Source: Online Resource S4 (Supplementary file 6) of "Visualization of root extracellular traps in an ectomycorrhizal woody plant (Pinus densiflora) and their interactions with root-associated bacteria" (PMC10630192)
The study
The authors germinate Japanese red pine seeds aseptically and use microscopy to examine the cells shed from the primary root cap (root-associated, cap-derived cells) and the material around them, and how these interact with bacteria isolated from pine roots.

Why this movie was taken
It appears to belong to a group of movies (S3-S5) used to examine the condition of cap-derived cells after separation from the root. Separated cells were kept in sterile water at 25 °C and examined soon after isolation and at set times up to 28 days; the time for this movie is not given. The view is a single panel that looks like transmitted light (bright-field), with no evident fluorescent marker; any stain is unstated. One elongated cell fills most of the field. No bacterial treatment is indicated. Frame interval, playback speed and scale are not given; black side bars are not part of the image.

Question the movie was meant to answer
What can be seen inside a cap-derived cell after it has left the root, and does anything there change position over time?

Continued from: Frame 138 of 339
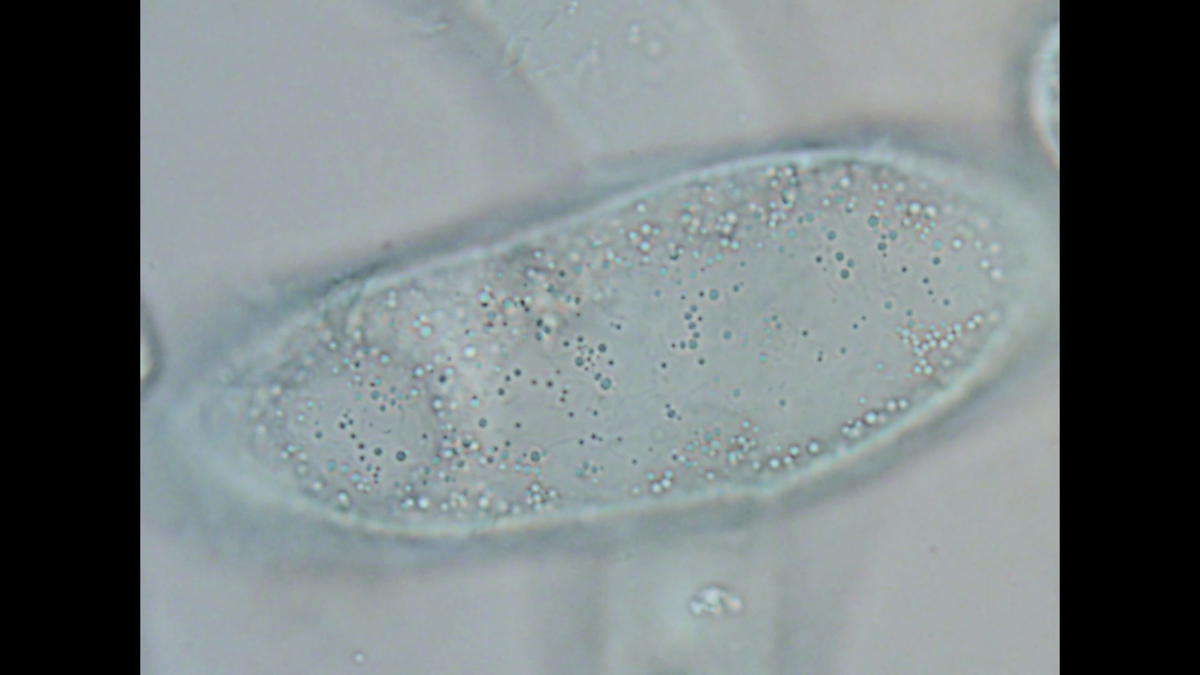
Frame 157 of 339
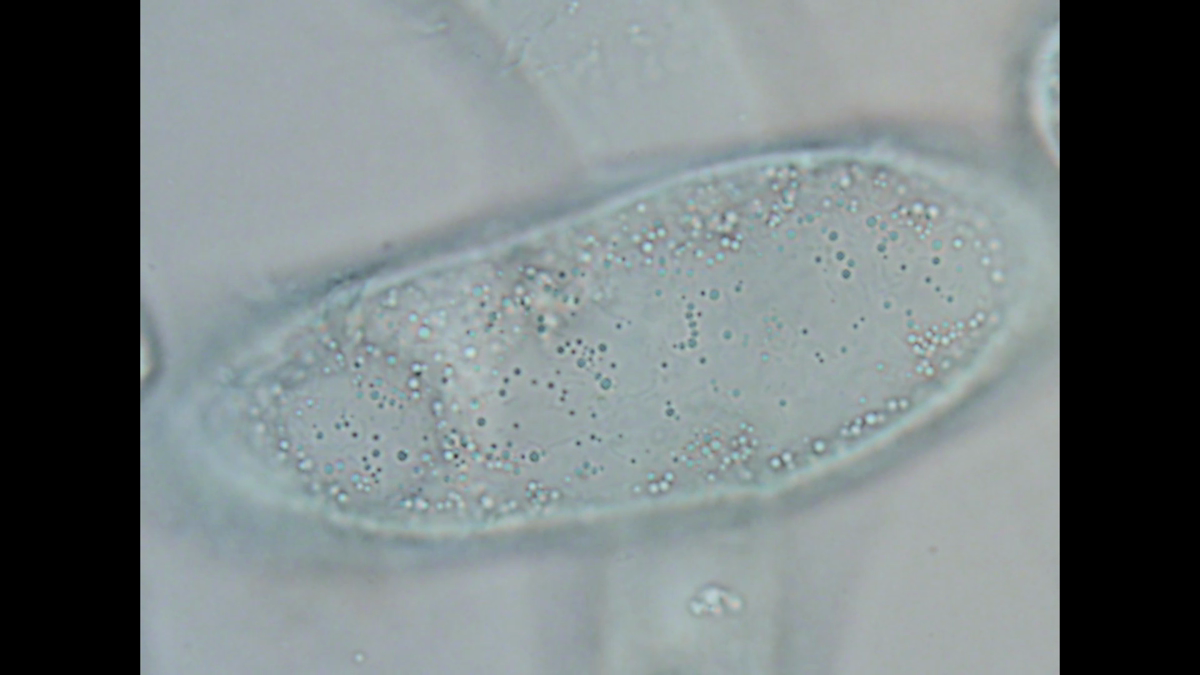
The cell pulls one small dark granule out of the chain on its rounded compartment's face and sends it toward the crossing band. The granule leaves its neighbours and travels about three of its own diameters in nearly one direction, passing a medium-sized granule that does not move. The trio it left behind and the larger dark granule also stay put. Similar granules a few diameters away stay restrained, so free diffusion throughout this thin layer is a poor explanation, and bulk flow would have carried them too. Transport along a strand, probably actin with myosin, fits best, although no strand is seen under it.

On the rim facing the band, a blurred granule comes into focus below another midway through the interval, so two pale granules lie stacked with a small dark one between them. At the band's lower end, granules gather beside the compartment as the knot nearer the wall loosens, but none can be traced from one group to the other. Pairs over the broad middle keep their spacing. Directed movement would need ATP, so it favours a living cell without proving it.

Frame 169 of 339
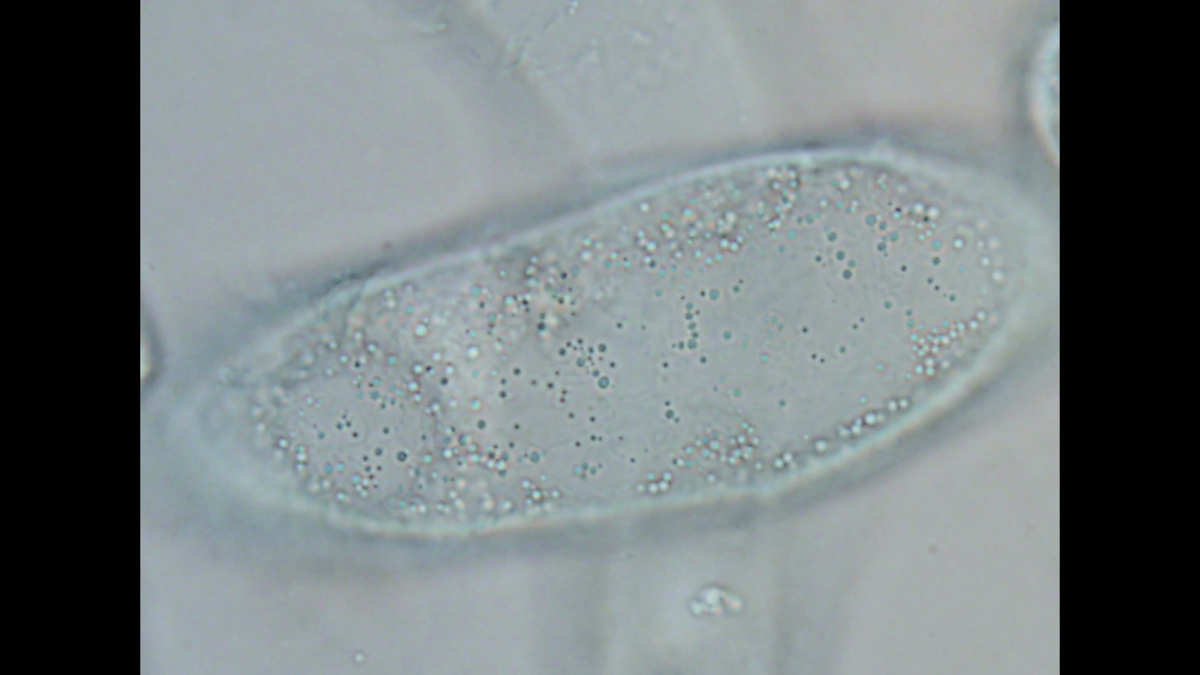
The cell keeps the small dark granule moving across the rounded compartment's face. It goes on in almost the same direction for another two to three diameters and now lies alone near the centre of the face, well away from the chain it left. Neighbours on both sides of its path hold their places. A run that persists over two intervals strengthens the case for a motor working along a track over thermal wandering, though confinement between vacuole and wall could also guide it.

On the rim facing the crossing band, the two stacked pale granules slip slightly out of line but both remain. The small dark one that lay between them shifts to the side of the upper one, toward the band. These granules keep separate outlines; if they are lipid droplets, as is likely, their coats probably prevent coalescence.

On the compartment's lower rim toward the narrow tip, granules draw into a short stack, and at the band's lower end they regroup again. The larger dark granule on the face and the pattern in the broad middle stay put. Most of the cytoplasm therefore only jiggles while a few granules travel; a viability stain would still be needed to show survival.

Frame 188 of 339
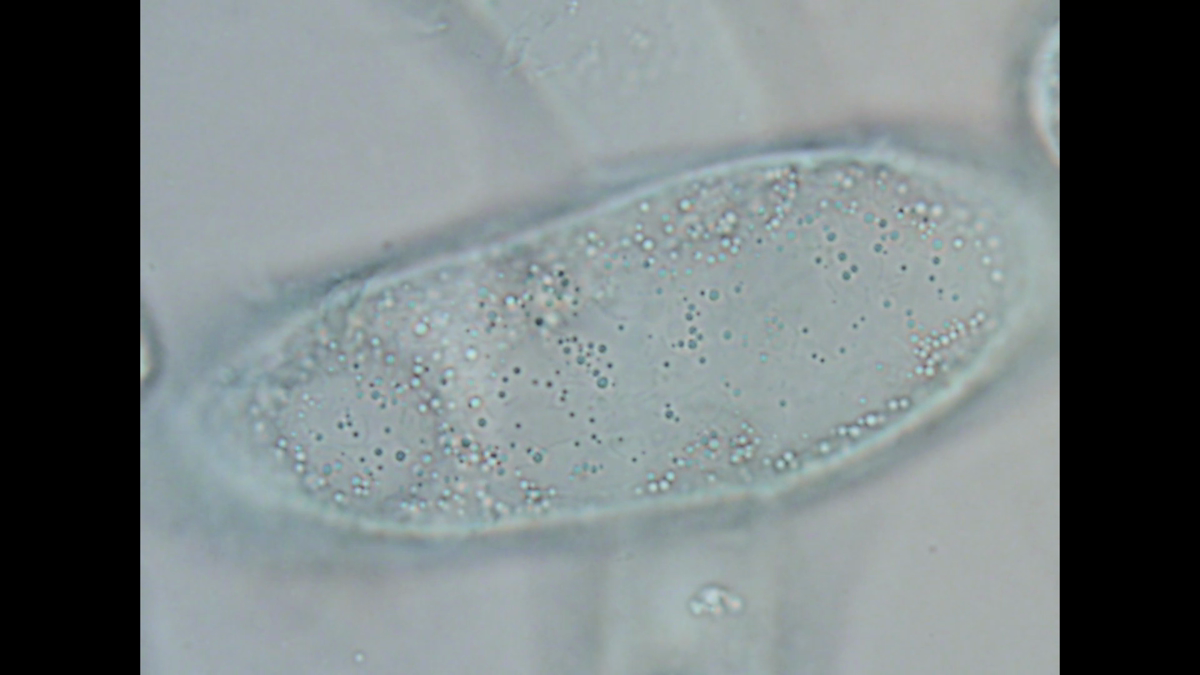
The cell stops the small dark granule near the centre of its rounded compartment's face: the granule drifts slightly farther early on and then stays where it is. Having left a chain, crossed open cytoplasm and halted, it has shown the start, run and stop expected of an organelle that binds and releases a track. A trio of small dark granules behind it stays together with only slight shuffling, and the larger dark granule again barely moves. Granules of similar size thus differ greatly in mobility, so size alone cannot explain who moves.

The border toward the crossing band becomes more sharply edged by granules from about midway. There the two pale granules that had been stacked draw closer together again, without merging, and others collect beside them. Upper-rim granules change contrast, probably by small moves in depth, while the compartment keeps its size and place.

At the band's upper end, granules regroup into a more compact cluster, and the group bordering the broad middle changes spacing, while pairs farther away hold. Local jiggling with occasional directed runs describes the cell better than either one alone.

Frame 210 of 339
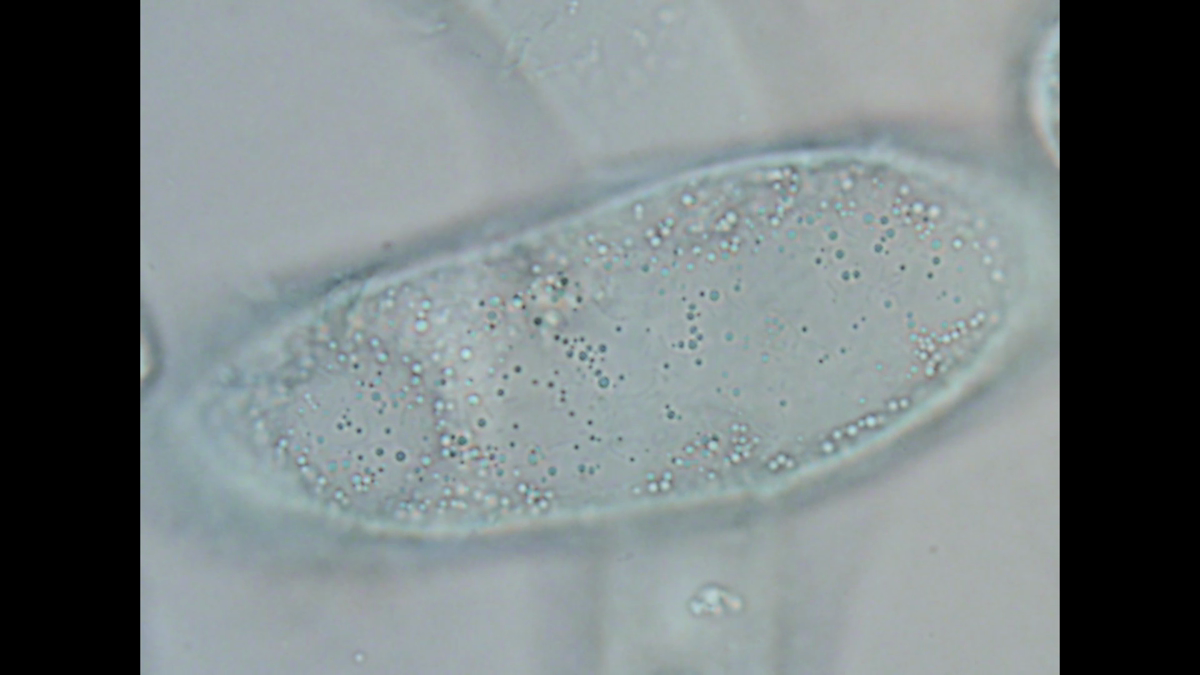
The cell is bringing granules into line along one border of its rounded compartment. On the rim facing the crossing band, scattered granules form a more distinct curved row from about midway, and it persists to the end. They probably lie in a narrow wedge of cytoplasm squeezed against the vacuole lobe, where jostling alone could line them up; attachment to a strand is possible, but none runs along the row.

Along the upper margin just beyond the band, one granule begins to move steadily toward the broad end, by about its own diameter so far, while a cluster beside it stays. Others earlier left their places in the same way, so this may be another run starting.

Across the compartment's face, the trio and the larger dark granule hold their places, the former traveller stays where it stopped, and fainter granules toward the narrow tip draw into a short oblique line. In the broad middle, the group beside the band spreads slightly, and a few granules toward the broad end change spacing too, so that layer is not wholly fixed. Most of this needs only jiggling, but the upper-margin granule does not look random.

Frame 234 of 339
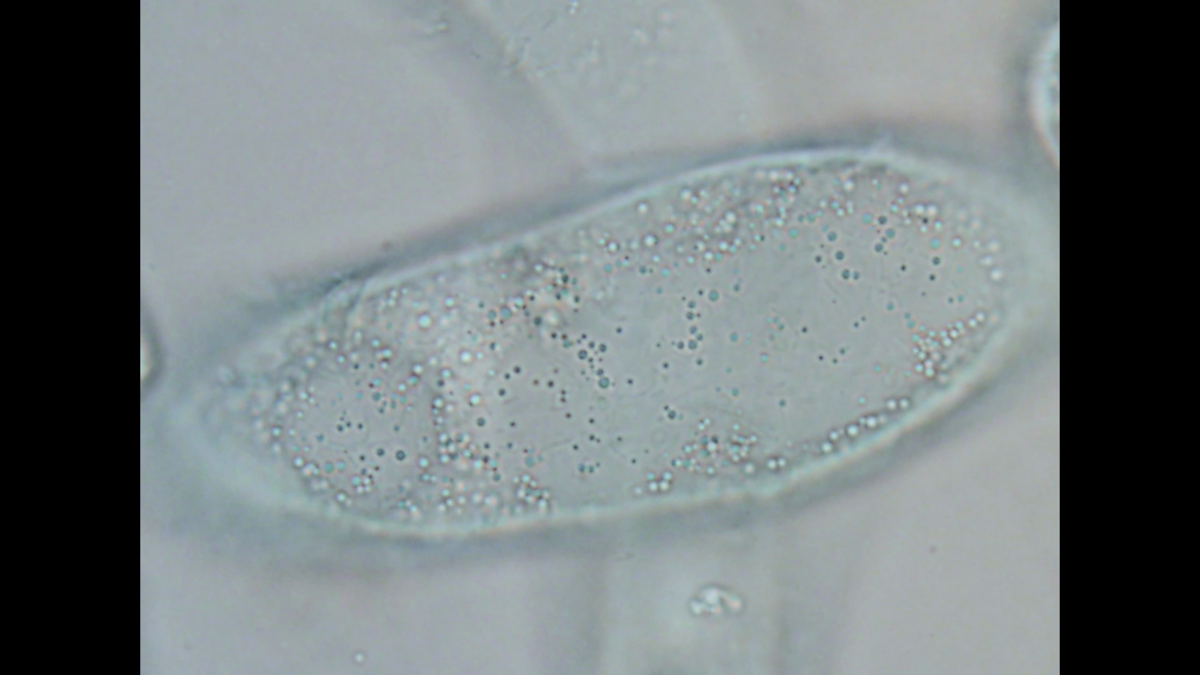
The cell is now moving granules along its two long margins in opposite directions. Beside the upper margin, the granule that had begun to travel goes on toward the broad end for two to three diameters. Along the lower wall, a small faint granule runs a similar distance toward the narrow end, past larger granules that stay in their row. Drift or tilt of the whole cell would shift both margins the same way, and thermal motion has no preferred direction. Slow transport along cytoplasmic tracks, with many granules not attached at any moment, fits better, and it would need a cell that still makes ATP.

On the compartment's rim facing the crossing band, the row persists although its members shift, and at its lower end the dark-centred knot gives way to a looser, mostly bright-centred group. One small granule leaves the upper part of this rim and starts across the edge of the face toward the upper rim.

The short oblique line toward the narrow tip becomes a cluster and then spreads. The trio and the larger dark granule hold their places, as do many granules in the broad middle, so there is no bulk stream.

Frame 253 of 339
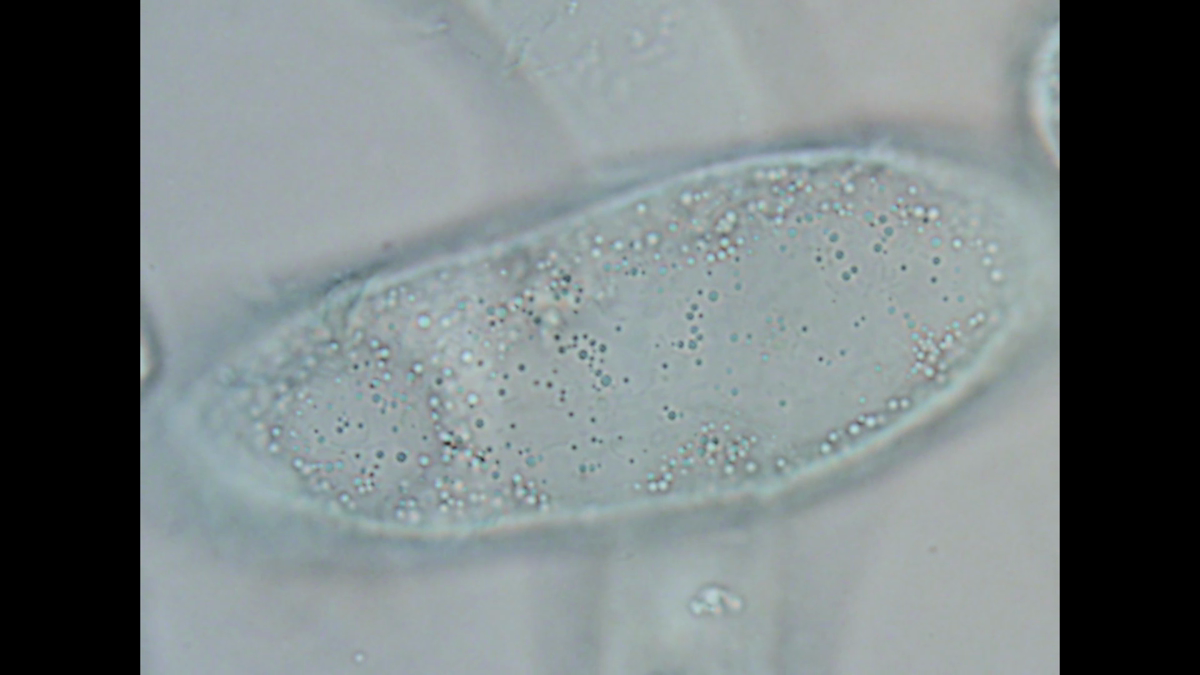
The cell carries one small bright-centred granule across the edge of its rounded compartment's face, from the rim beside the crossing band toward the upper rim. It leaves the pair it had touched and travels two to three diameters in one smooth, slightly curved path, while the larger granules it passes stay in place. This is one of the clearest runs so far, and its steady direction favours motor-driven transport, probably actin-myosin, over jiggling.

At the lower end of the row facing the band, the looser group draws into a compact oblique chain early in the interval. The chain runs from the compartment's rim into the band and lasts to the end while its members shift and its dark gaps deepen. Those dark spots probably arise where granules crowd or overlap in depth. The same spot has now packed and loosened several times, which fits a pocket of fluid cytoplasm beside the vacuole lobe where granules meet without fusing.

The trio and the larger dark granule on the face stay put, so focus is steady. Along the lower margin of the broad middle, granules line up into a clearer row, and beside the upper margin another one moves toward the broad end.

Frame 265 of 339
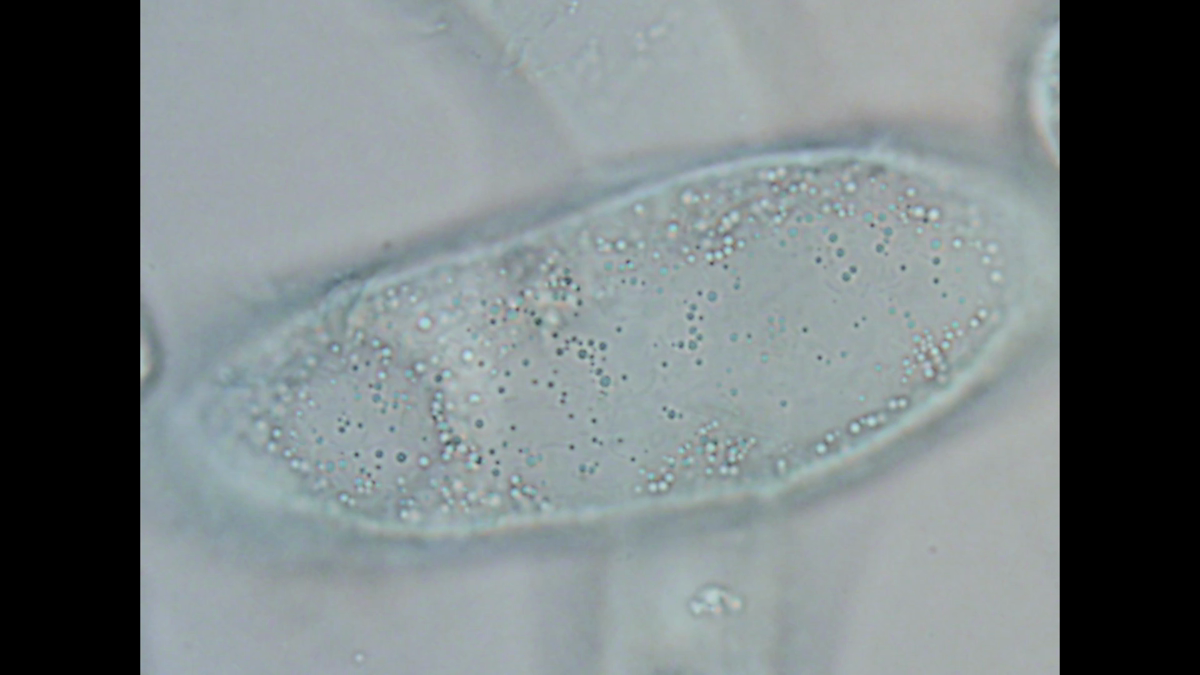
The cell lets its small travelling granule come to rest close to the upper rim of the rounded compartment, below a stacked pair there, after slowing over a last short distance. Beside the upper margin another granule keeps moving toward the broad end by more than its own diameter. Runs therefore end at new places and start elsewhere, as expected of organelles that bind and release tracks independently.

At the lower end of the row beside the compartment, the oblique chain breaks up. The chain and its dark gaps are clear at first, then its members spread apart and regroup around midway. By the end they lie more along the compartment's border as a curved row of bright-centred granules, with fewer dark gaps. Losing those gaps as the granules rearrange supports crowding or overlap in depth as their cause, and the granules again separate without visible fusion.

The trio and the larger dark granule on the face keep their places, so neither whole-cell drift nor a large focus shift explains these changes. At the broad end, a cluster near the lower margin also loosens and repacks, showing that reversible crowding is not peculiar to the band.

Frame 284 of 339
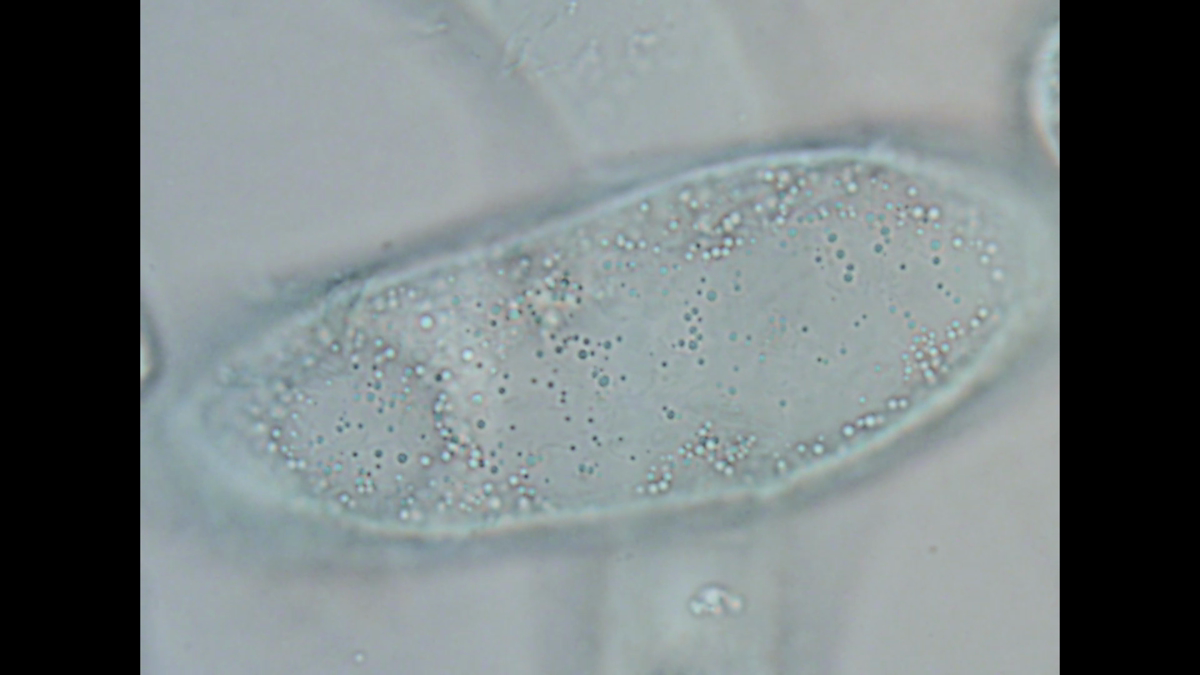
The cell again packs and loosens granules at the lower end of the row beside its rounded compartment. Dark gaps deepen early, clear, return around midway, and mostly give way to a bright-centred curved row by the end. Such back-and-forth change looks like granules jostling past one another in depth.

Farther into the broad middle, one dark granule that had been close to the band keeps moving away from it, obliquely toward the upper margin, by more than two diameters. Its small neighbours stay where they were, and it pales slightly, probably moving in depth. Beside the upper margin the other traveller also continues toward the broad end. Jostling and travel thus go on side by side, the travel probably by actin-myosin.

Within the band, the largest pale granules stay almost in place while smaller ones around them regroup; slower diffusion of larger particles, anchoring or crowding could each hold them. Where the band meets the broad middle, a short chain of small granules breaks up, and along the lower margin a gap opens in the row toward the broad end. The trio and the larger dark granule on the compartment's face hold their places.

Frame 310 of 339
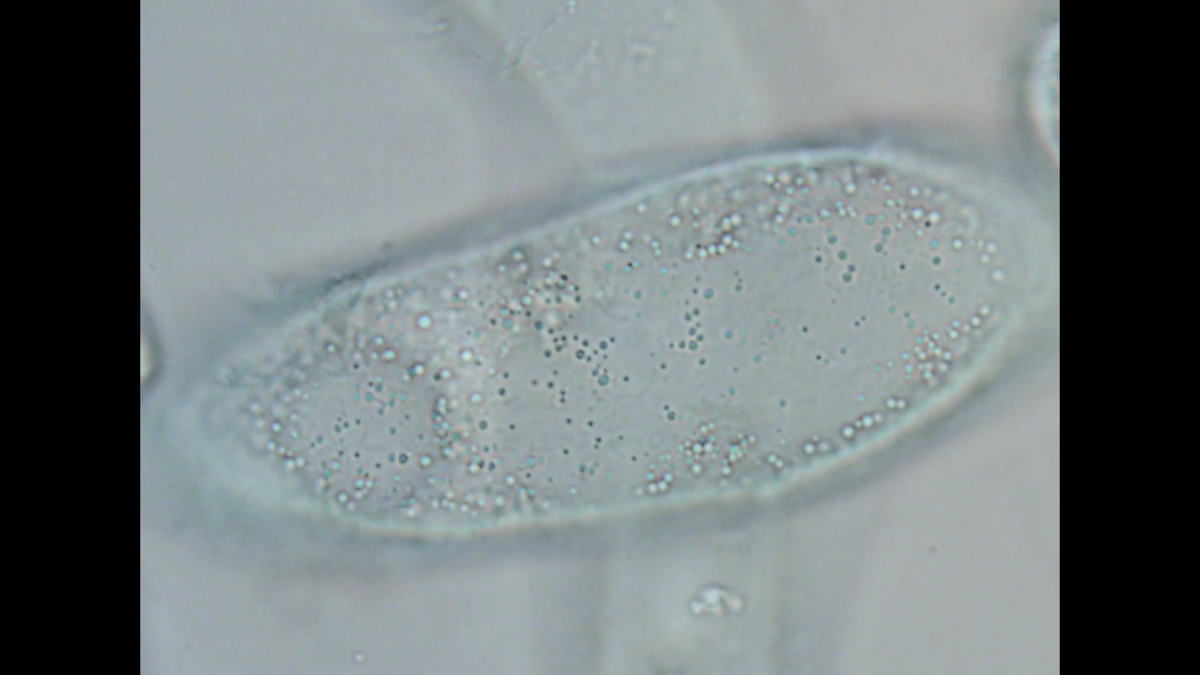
The cell moves a granule along its lower wall, away from the broad end, until it touches another and the two turn together as a pair. It covers about three diameters in a steady line while larger granules in the row behind it barely shift. This is the same direction as the earlier run along that wall, so transport there seems to have a preferred sense.

On the compartment's face, a medium-sized granule that had long sat a few diameters from the larger dark one closes the gap and comes to rest against it, without merging. The larger one and the trio stay put.

The row beside the compartment thins at its lower end, while its upper part stays packed against the rim. Around midway its lower members spread apart, and by the end only a short stack remains, with separate granules below it. Meanwhile scattered granules along the adjoining lower margin line up more clearly beside the wall. Exchange between the two groups is possible, but none can be followed from one to the other. The biggest pale granules in the band also barely move. Local jiggling and directed transport continue together; the latter favours a living cell.

